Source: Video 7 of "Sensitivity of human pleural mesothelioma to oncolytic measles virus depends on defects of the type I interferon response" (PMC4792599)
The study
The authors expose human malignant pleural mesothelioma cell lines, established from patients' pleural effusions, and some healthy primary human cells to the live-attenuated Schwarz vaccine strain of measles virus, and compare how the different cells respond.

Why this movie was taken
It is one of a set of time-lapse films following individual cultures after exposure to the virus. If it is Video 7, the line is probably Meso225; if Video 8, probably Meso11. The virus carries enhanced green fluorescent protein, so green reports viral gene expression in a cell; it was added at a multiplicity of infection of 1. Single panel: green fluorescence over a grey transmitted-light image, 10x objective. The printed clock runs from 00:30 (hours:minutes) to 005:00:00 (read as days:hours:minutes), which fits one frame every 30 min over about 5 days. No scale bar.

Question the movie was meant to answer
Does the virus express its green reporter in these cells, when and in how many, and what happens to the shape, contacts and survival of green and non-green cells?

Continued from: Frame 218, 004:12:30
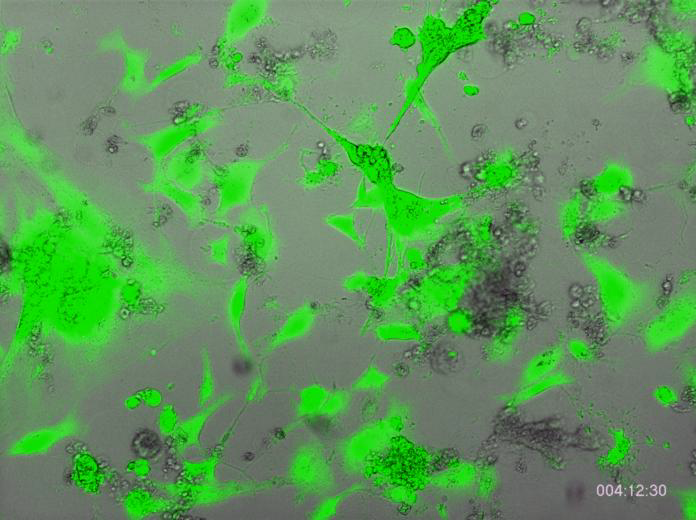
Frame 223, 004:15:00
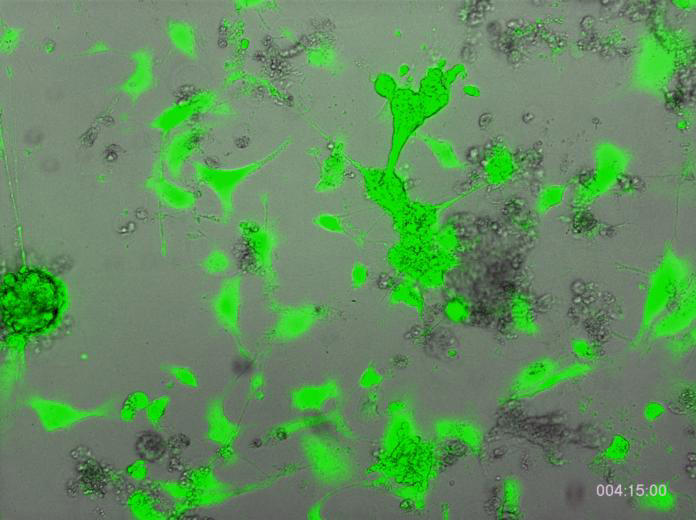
The left syncytium now collapses completely, as its tension overcomes its adhesions one after another. Its broad, dim skirt narrows from 109:30 and is reduced to a few stretched arms by 110:30; by 111:00 the body is a rounded, knobbly ball held by a fine thread above and a tail below. The skirt was therefore mostly thin cytoplasm, not out-of-focus light. Debris is swept along and clings to the ball, so much of it was lying on the syncytium. GFP remains strong, so general lysis has not followed yet.

The bridge in the upper-central syncytium still carries load. The upper part loses its top anchorage between 110:30 and 111:00 and is drawn down through a thickening neck, so its contents move as one with the lower part. The lower part crumples at the same time, along with GFP-positive cytoplasm beside the dead remains, suggesting that this had fused with it.

In the lower left, a small blebbed body loses its GFP by 110:00, probably through lysis.

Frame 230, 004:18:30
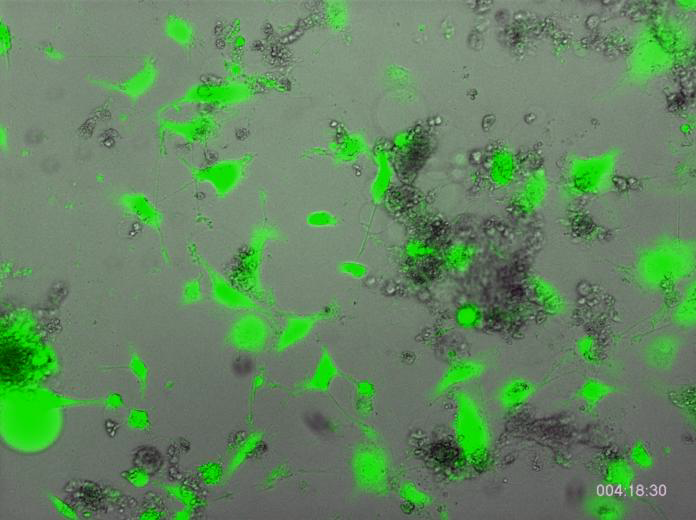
The upper-central syncytium finally lyses, about 10 h after it began collapsing. Its upper and lower parts draw together into one mass by 112:00. By 113:00 smooth, round blisters ring its margin, as expected when fluid enters and membrane lifts off a failing cortex. The blisters pale by 113:30, and by 114:30 granular remains lie among nearly empty ghosts. GFP thus leaks over about an hour to an hour and a half, a swelling, lytic end unlike tidy apoptotic fragmentation. Both parts dying together supports one continuous cytoplasm.

The lower-central clump, bright at 112:30, becomes dark remains by 113:00, about 11.5 h after its collapse; a GFP-positive cell then emerges beside it, probably a living neighbour.

The left ball loses its upper tether and is pulled downward. By 113:30 a large, smooth GFP-filled balloon protrudes beneath it, probably a giant bleb whose membrane is still sealed. The neighbouring spread cell slides toward it and by 114:30 shows only as a thin process at its edge. It could lie beneath or against the balloon, or have fused with it; the balloon's bright GFP hides which. Single infected cells continue migrating.

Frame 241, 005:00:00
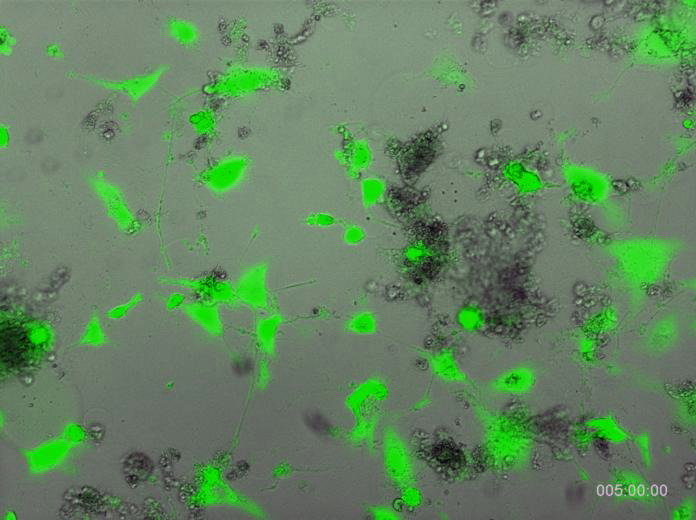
The left syncytium finally lyses, and its leak is unusually slow. Its knobbly body loses most of its GFP by 117:00, leaving dark granular remains. The balloon beneath it fades steadily from 114:30, loses about half its signal in an hour and a half, and is a nearly empty ghost by 120:00 without bursting. Parallel loss suggests one continuous cytoplasm draining through small membrane lesions. A bright round spot persisting in the remains is probably a separate, intact cell.

As the balloon pales, a sharply bright spread cell becomes visible within its outline, then shifts beyond its lower edge. Its retained GFP shows that this neighbour lay under or against the balloon and had not fused with it.

Nearby, two infected cells align closely at 118:00 and separate by 119:00, again showing contact without fusion. By five days, syncytial lysis has left bare substrate and debris, yet dozens of GFP-positive cells remain adherent and mobile. No clearly living GFP-negative cell is evident, so viral expression is widespread but killing is incomplete.

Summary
Measles virus turns these mesothelioma cells into producers of viral proteins and then, where membranes fuse, into shared cytoplasms that die as units. At 00:30 a proliferating, nearly continuous sheet shows no GFP. Viral expression is first faintly detectable near 13:00, and one of the first GFP-positive cells still divides, by 15:30. By 28:00 neighbouring cells have joined into a syncytium, as expected when viral glycoproteins reach the surface. Clearly GFP-positive area grows from about 1% of the field at 24:00 to 29% at 48:00 and 56% at 62:00, when most surviving cells carry signal.

Syncytia stay spread for hours, then contract abruptly, often within 30 to 60 min, probably because actomyosin tension overcomes failing adhesions. Most that could be followed later lose GFP, consistent with membrane rupture: the upper-right one contracts by 42:30 and lyses by 45:00, the central one contracts from 43:30 and lyses by 53:00, the lower-right one runs from 68:00 to 74:00, and the upper-central one from 103:00 to 114:30. The left syncytium re-spreads after its first collapse and lyses by 120:00. One fragments at 95:00. Single infected cells often migrate for many hours, though some shrink or bleb abruptly. By five days, bare substrate and debris surround dozens of GFP-positive cells.

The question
The movie answers the question partly. Viral expression is clear: no cell has GFP at 00:30, GFP is first faintly seen near 13:00, many cells have it by 55:00 (002:07:00), and nearly all visible survivors have it by 85:00 (003:13:00). Fusion, contraction and lysis are well supported, for example by the dark central remains at 55:00 and the contracted star at 101:30 (004:05:30). The frame at 120:00 shows extensive loss of the sheet but many living GFP-positive cells.

GFP-negative cells persist beyond two days, then become hard to find; their individual fates were not resolved. Without a matched uninfected control or death marker, the virus's share of all deaths remains unproven, as does the line's identity. Two other films of the set show GFP-positive masses that collapse and darken in the same way, and a third, unlabelled one shows a sheet that stays intact with almost no GFP over three days, so sheet loss tracks GFP across films.

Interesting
1. Contraction and lysis are separable. Lysis follows after about 2.5 to 11.5 h, and the left syncytium re-spreads before collapsing again. Adhesion failure may come before commitment to death. I am fairly sure of the sequence, not the cause. Test: myosin inhibition, with adhesion, calcium and membrane-integrity reporters.

2. Some infected cells touch without lasting fusion, near 99:30 and 118:00, and others migrate for hours. They may have little surface fusion protein, low receptor after infection, or defective virus. The separation is clear; the reason is a guess. Test: live surface staining for haemagglutinin, fusion protein and CD46, mixed-colour fusion assays and sequencing of late virus.

3. Membrane failure takes different forms: the central, lower-right and small lower-left syncytia lose most GFP within 30 min, the upper-central one swells and empties over about 1.5 h, and the left balloon fades over about 5.5 h without visibly bursting. Small, partly repaired lesions or different death pathways could explain this. Confidence is moderate for differing kinetics, low for mechanism. Test: impermeant dye and size-graded dextrans, with caspase and MLKL or gasdermin inhibition or knockout.

